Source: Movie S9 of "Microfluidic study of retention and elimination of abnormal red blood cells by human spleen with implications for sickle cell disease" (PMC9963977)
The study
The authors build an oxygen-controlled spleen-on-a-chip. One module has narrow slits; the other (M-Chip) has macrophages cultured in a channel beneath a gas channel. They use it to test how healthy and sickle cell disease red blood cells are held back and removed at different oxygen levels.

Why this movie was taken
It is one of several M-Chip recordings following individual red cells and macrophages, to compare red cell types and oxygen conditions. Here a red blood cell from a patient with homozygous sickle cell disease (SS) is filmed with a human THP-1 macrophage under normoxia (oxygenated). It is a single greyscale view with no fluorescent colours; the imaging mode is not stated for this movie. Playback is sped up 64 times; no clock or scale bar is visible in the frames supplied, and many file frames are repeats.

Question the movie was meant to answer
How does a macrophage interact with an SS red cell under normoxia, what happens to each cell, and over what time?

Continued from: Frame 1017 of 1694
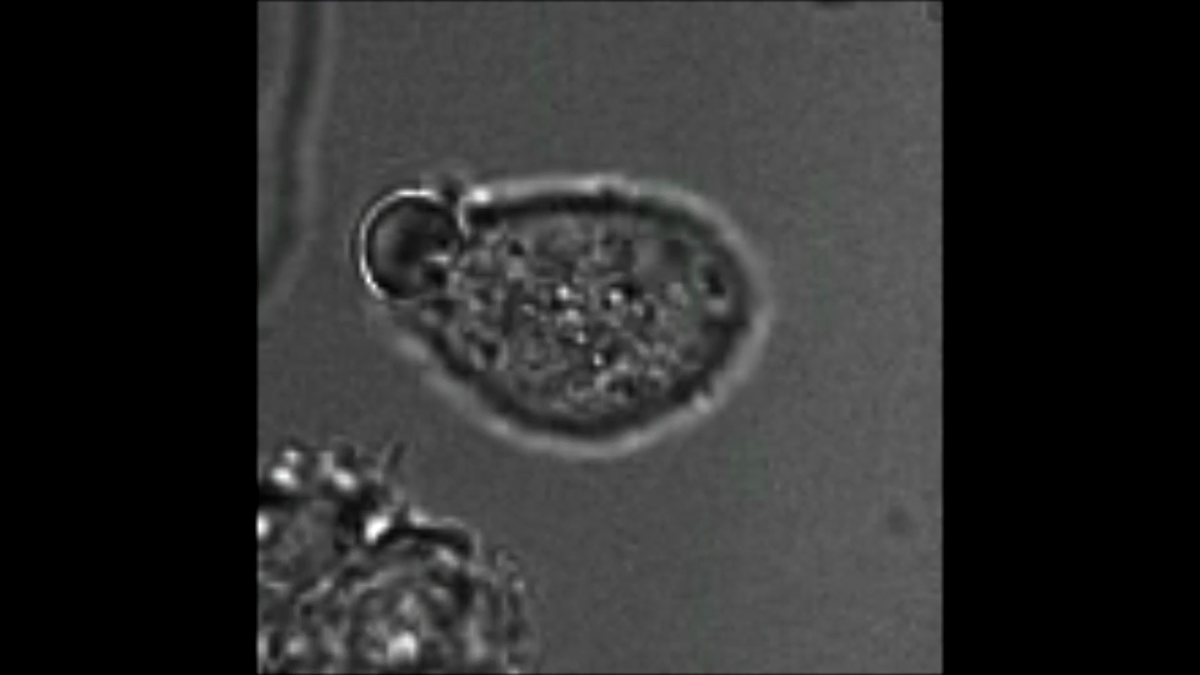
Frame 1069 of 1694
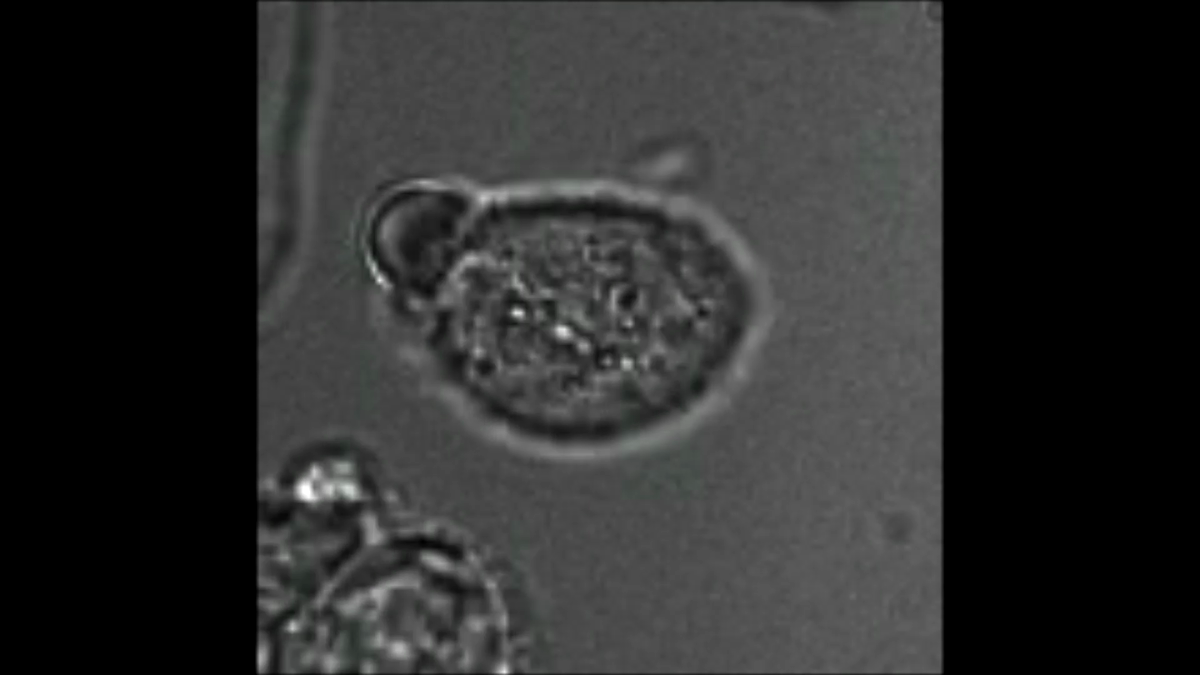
The macrophage probes the SS red cell again, after another retreat. Granular material first overlaps the red cell's lower near side, then withdraws until the target is again almost a full dark circle. Near the end, quite abruptly, a rounded, bright-edged lobe of granular cytoplasm covers the lower near side, the macrophage's upper margin runs into the red cell's without the earlier gap, and the red cell shows as a dome. This fits actin pushing another protrusion over or under the target, but the dome appears within a few frames of refocusing, so a different optical slice through an existing overlap could look similar. The outer side remains free and dark, so neither engulfment nor haemoglobin loss is shown; the brief paling beforehand was a focus shift.

The neighbouring cell's spike soon collapses into its crumpled edge, favouring a ruffle seen edge-on. That edge then abruptly becomes a smooth bulge over bright granules and persists after focus returns, perhaps another bleb. The faint body above the macrophage probably drifted in rather than grew from it.

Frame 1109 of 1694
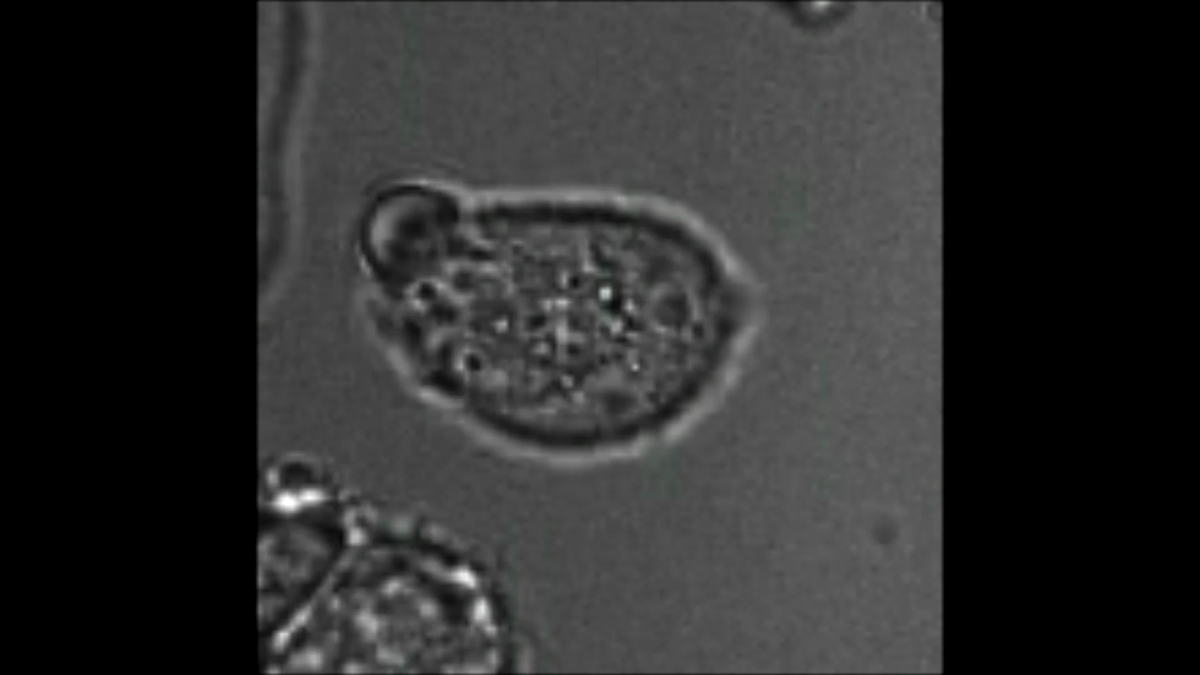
The macrophage gives up its last push, then pushes again lower down, so it is still probing the SS red cell rather than closing a cup. The overlap over the near side soon clears and the red cell again shows as a nearly complete dark disc, so that overlap was reversible or partly optical. Meanwhile the thin front beside the target gradually fills with vesicles, and by the end it extends beneath the red cell and overlaps its lower near side. A late focus change exaggerates this overlap, but the broader front had already been building. The red cell's outer side remains free, with no convincing haemoglobin loss.

The macrophage's opposite end gradually narrows to a point. This fits front–rear polarity, probably actin growth at the front and myosin contraction behind, though an adhesion holding the rear could look similar.

The neighbouring cell's bulge steadily shrinks over its compacting bright granules, supporting bleb retraction, while small knobs appear on the adjoining cell, perhaps ruffles or new blebs.

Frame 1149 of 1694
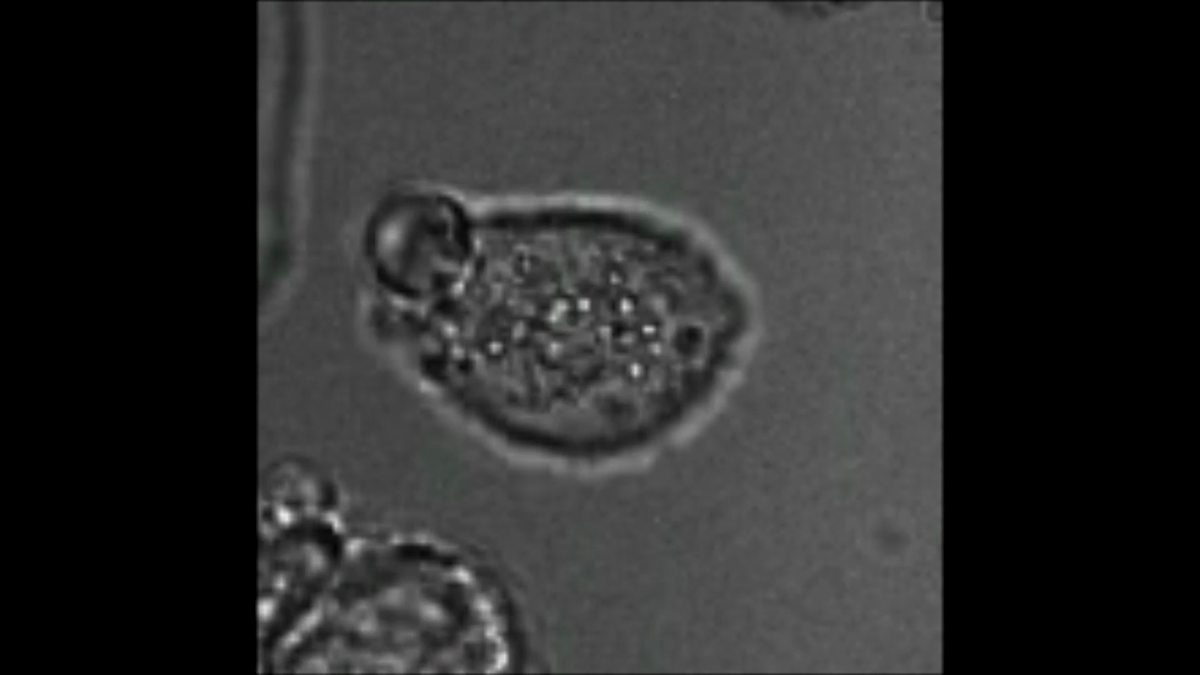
The macrophage lets its latest overlap go and is still probing the SS red cell rather than enclosing it. Soon after the last push, the red cell again shows a nearly complete round, dark outline and holds it for most of the interval. Meanwhile the macrophage front beneath it thins to a pale flap with a small knob, consistent with actin disassembling there. Late on, pale granular patches return at the red cell's lower near edge, perhaps another probe, but a focus change coincides. The red cell's outer side stays free, with no convincing shrinkage or haemoglobin loss, so contact alone has not committed the macrophage to uptake.

The neighbouring cell fairly quickly inflates a new smooth, clear bulge, which later becomes smaller and granular. The adjoining cell also raises a broad, smooth rim that later gains a beaded edge. Both sequences favour blebs: pressure lifts membrane off the cortex, then actomyosin probably rebuilds beneath it. The adjoining cell's earlier knobs may have been small blebs too.

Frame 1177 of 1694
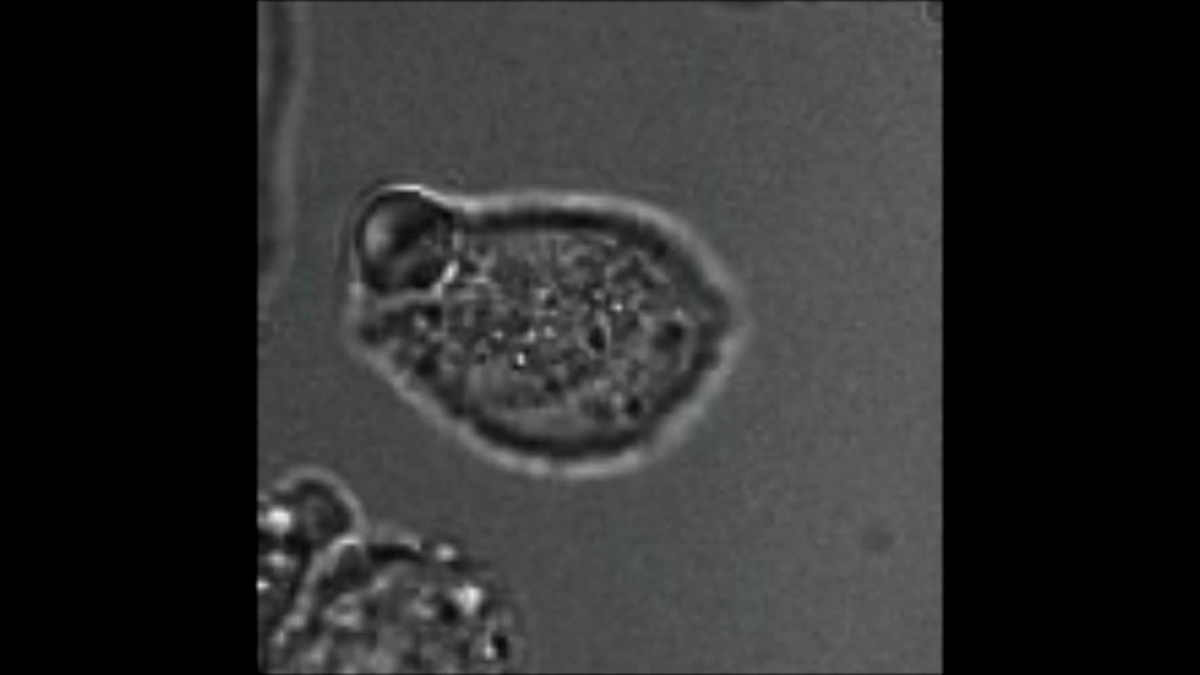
The macrophage is rebuilding its front beneath the SS red cell, but still not enclosing it. The thin flap there gradually fills with granular cytoplasm, and by the end it has a continuous edge running along the red cell's underside almost to its outer side. This fits renewed actin growth that cytoplasm and vesicles then enter, making a shallow seat for the target rather than a closed cup. The pale patches over the lower near side briefly spread, then largely clear to a narrow bright border, so that probe also appears to have been temporary. The red cell's outer side stays free, and it remains round and dark, with no convincing loss of haemoglobin; its slightly smaller look comes with a change of focus.

The neighbouring cell pushes a small knob from its granular bulge, which quickly expands into a smooth, clear dome and then holds its size. This fits a new bleb forming where the last one was being rebuilt, perhaps because the cortex there remains weakly attached. The adjoining cell's broad rim shrinks into a beaded edge, supporting bleb retraction.

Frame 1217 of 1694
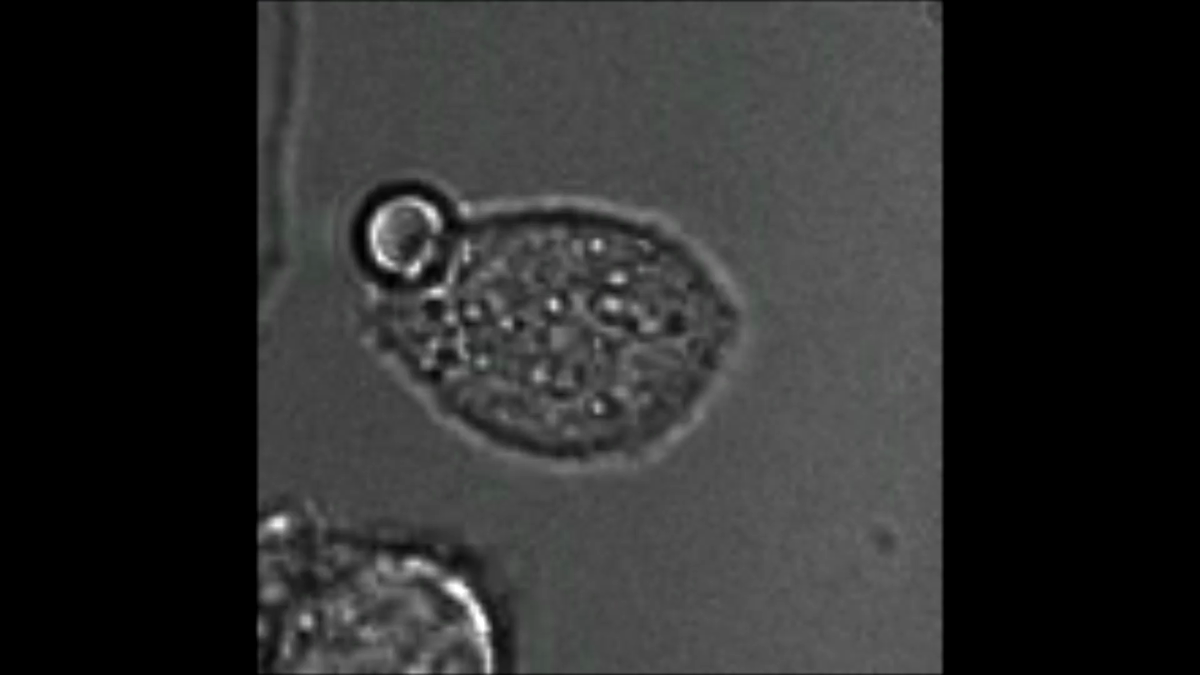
The macrophage keeps the SS red cell in its shallow seat, and the cup still does not close. The granular front stays beneath the red cell, so this support outlasts several earlier probes, but it does not climb the free outer side. The bright border at the lower near edge thins. A small notch then appears there and remains as a gap in the red cell's bright inner ring after refocusing, consistent with macrophage membrane overlapping or denting the target. The red cell's sudden change to a pale-centred ring, along with the coarser-looking vesicles, comes with that focus jump and is not evidence of haemoglobin loss.

The neighbouring cell draws in its clear dome steadily, first to a knob and then to a low, crumpled edge with a faint spike. This completes another bleb cycle, probably powered by actomyosin rebuilt beneath the membrane. The adjoining cell briefly smooths and rounds one shoulder, perhaps a small bleb, before its edge becomes ragged; its final bright band is largely optical.

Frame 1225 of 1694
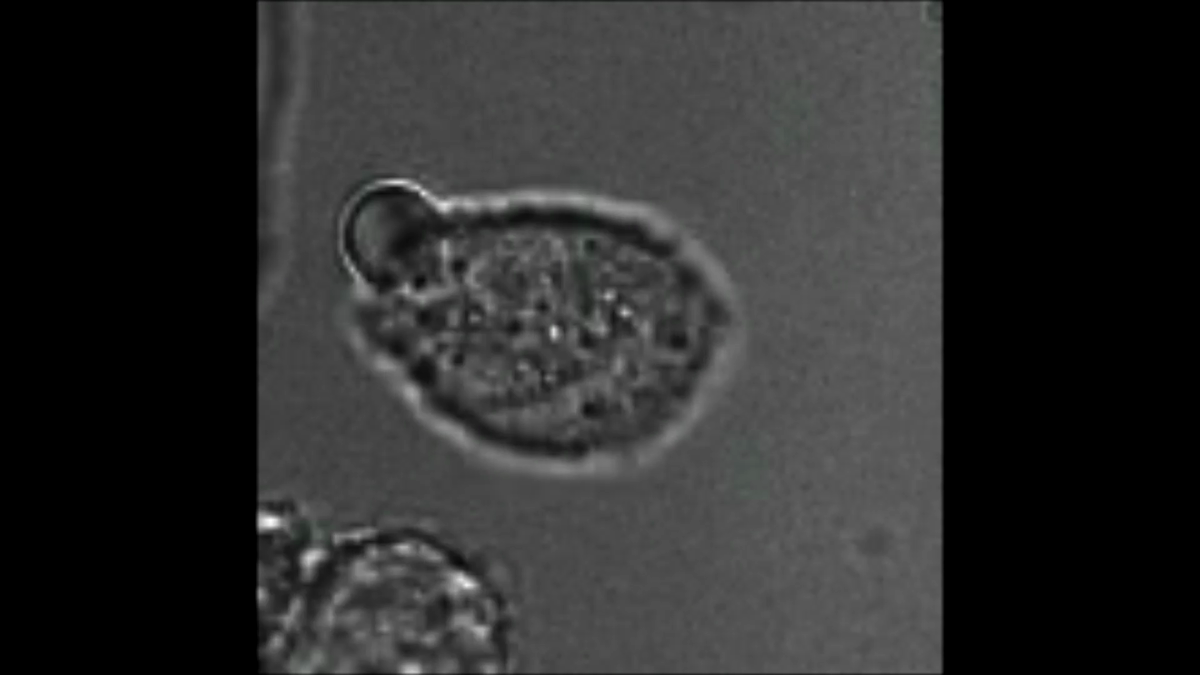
The macrophage keeps the SS red cell in its shallow seat, and the apparent jump toward uptake is mostly a change of focal plane rather than cup growth. Over this short interval the red cell goes from a pale-centred ring to a nearly complete dark disc. It then becomes a dome whose upper margin runs into the macrophage's. The return of the dark interior supports retained haemoglobin.

In the final plane, granular material covers the red cell's lower near side, bounded by a bright, angled edge, while the outer side stays free. This fits macrophage cytoplasm lying over or under part of the target at one height, probably in the front that built up earlier. True indentation is still possible.

The macrophage's vesicles switch contrast with focus, so transport cannot be judged. The adjoining cell loses its bright band but keeps a finely uneven edge, with no clear new bleb.

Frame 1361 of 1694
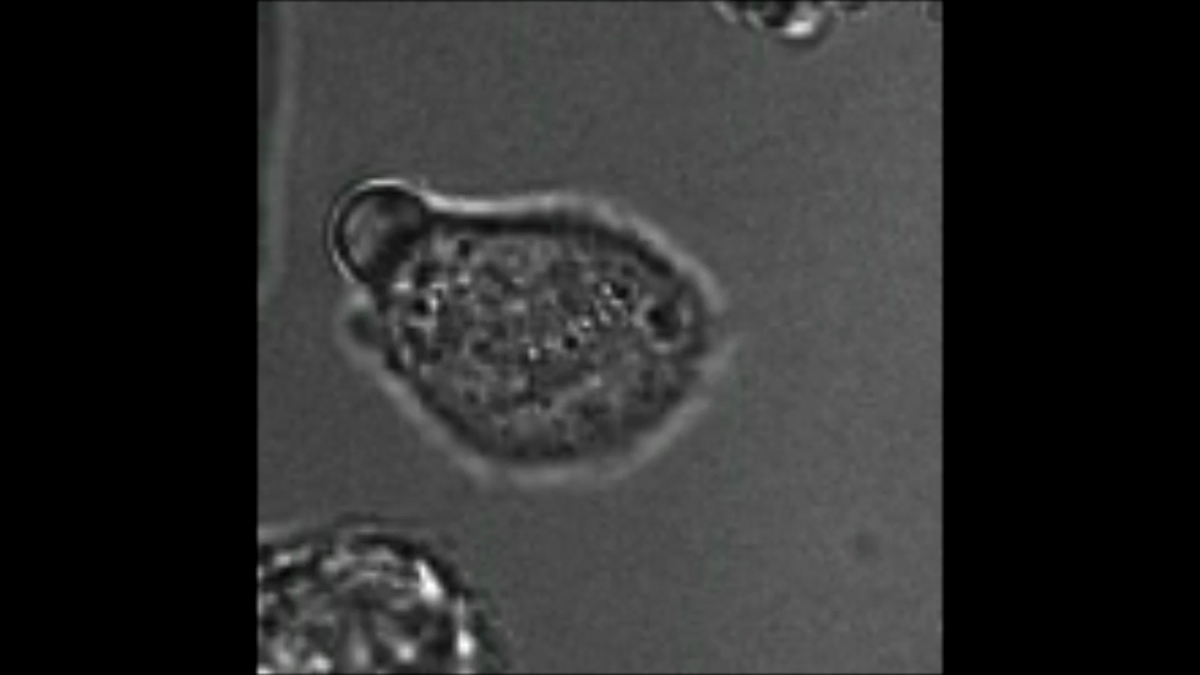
The macrophage loses most of the shallow seat beneath the SS red cell and renews its push directly at the contact. The front beneath the target gradually thins, ending as a small lobe, while granules and vesicles collect just behind the contact. This fits actin disassembling in one protrusion while cytoplasm is redirected to another. By the end, the macrophage's upper margin dips and tapers smoothly into the red cell, perhaps because adhesion is pulling on its cortex.

The red cell repeatedly reappears as a nearly complete disc, so its final dome probably reflects overlap or focus rather than lost material. Its outer side remains free, with no convincing haemoglobin loss.

A dark vesicle becomes prominent at the macrophage's opposite end and persists. That end becomes blunter, weakening my earlier reading of a contracted, polarised rear.

One neighbouring cell inflates a smooth bulge, which then gives way to a low, crumpled edge, consistent with another bleb. A granular cell also enters above the macrophage, moving or extending farther than the field drift explains.

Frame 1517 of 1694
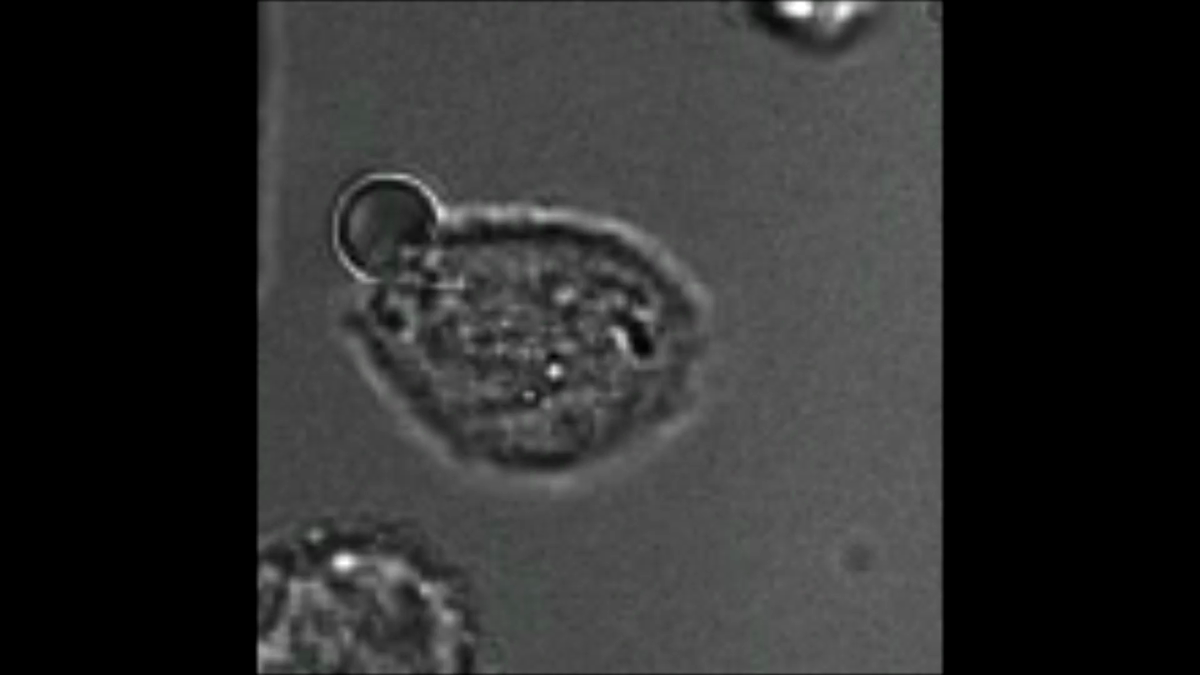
The macrophage relaxes its pull on the upper side of the SS red cell and rebuilds its front underneath, still without closing a cup. Its dipped, tapering upper margin gradually straightens and then arches, leaving a distinct corner with the red cell, so any cortical tension there was temporary. The small lobe beneath the target meanwhile broadens into a pointed front containing vesicles, and granular material overlaps the red cell's lower near side at the end. This fits actin shifting between protrusions, as in earlier probes.

The red cell alternates between dome and disc, then ends as a nearly complete, evenly dark circle with its outer side free. That supports retained haemoglobin and shows the last dome was not lost material.

At the macrophage's opposite end, the dark vesicle becomes indistinct, and a larger, elongated dark body is present later. I therefore cannot call it one persistent vesicle; clustering or fusion is possible, as is refocusing. The lower neighbouring cell keeps a crumpled, beaded edge without a clear new bleb.

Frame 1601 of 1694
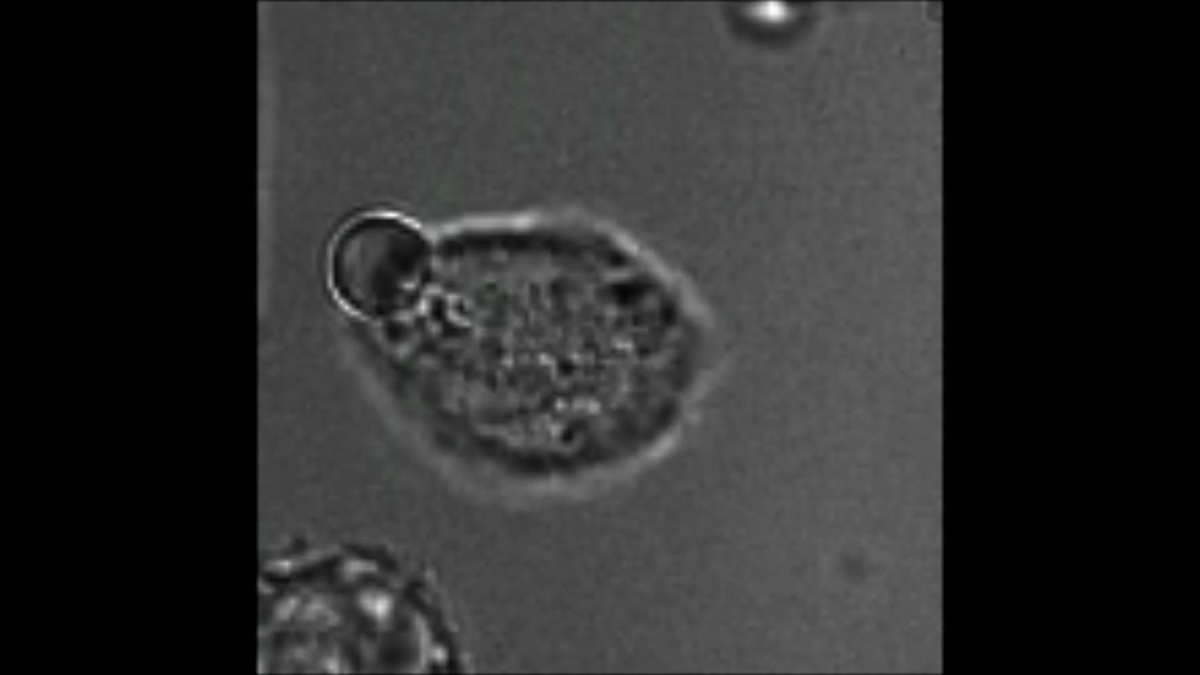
The macrophage withdraws the front it had rebuilt beneath the SS red cell, and the red cell shifts into the space left behind. A bright-edged fold briefly sharpens under the target, then the pointed front recedes until the macrophage's lower margin slopes directly from the contact. Over the same period the red cell moves gradually along the macrophage's edge by about a quarter of its own diameter, more than field drift explains. Retracting actin probably drags a target bound by adhesion receptors, though a change in macrophage shape could also reposition it.

Granules gather just behind the contact late on, as the red cell's near half darkens and its contact edge becomes irregular. This may be local denting or macrophage overlap, but tilt or focus could contribute. The outer side stays free, with no convincing haemoglobin loss, so uptake remains incomplete.

At the macrophage's opposite end, the elongated dark body resolves into two bodies, which favours clustered vesicles over the fusion I considered earlier.

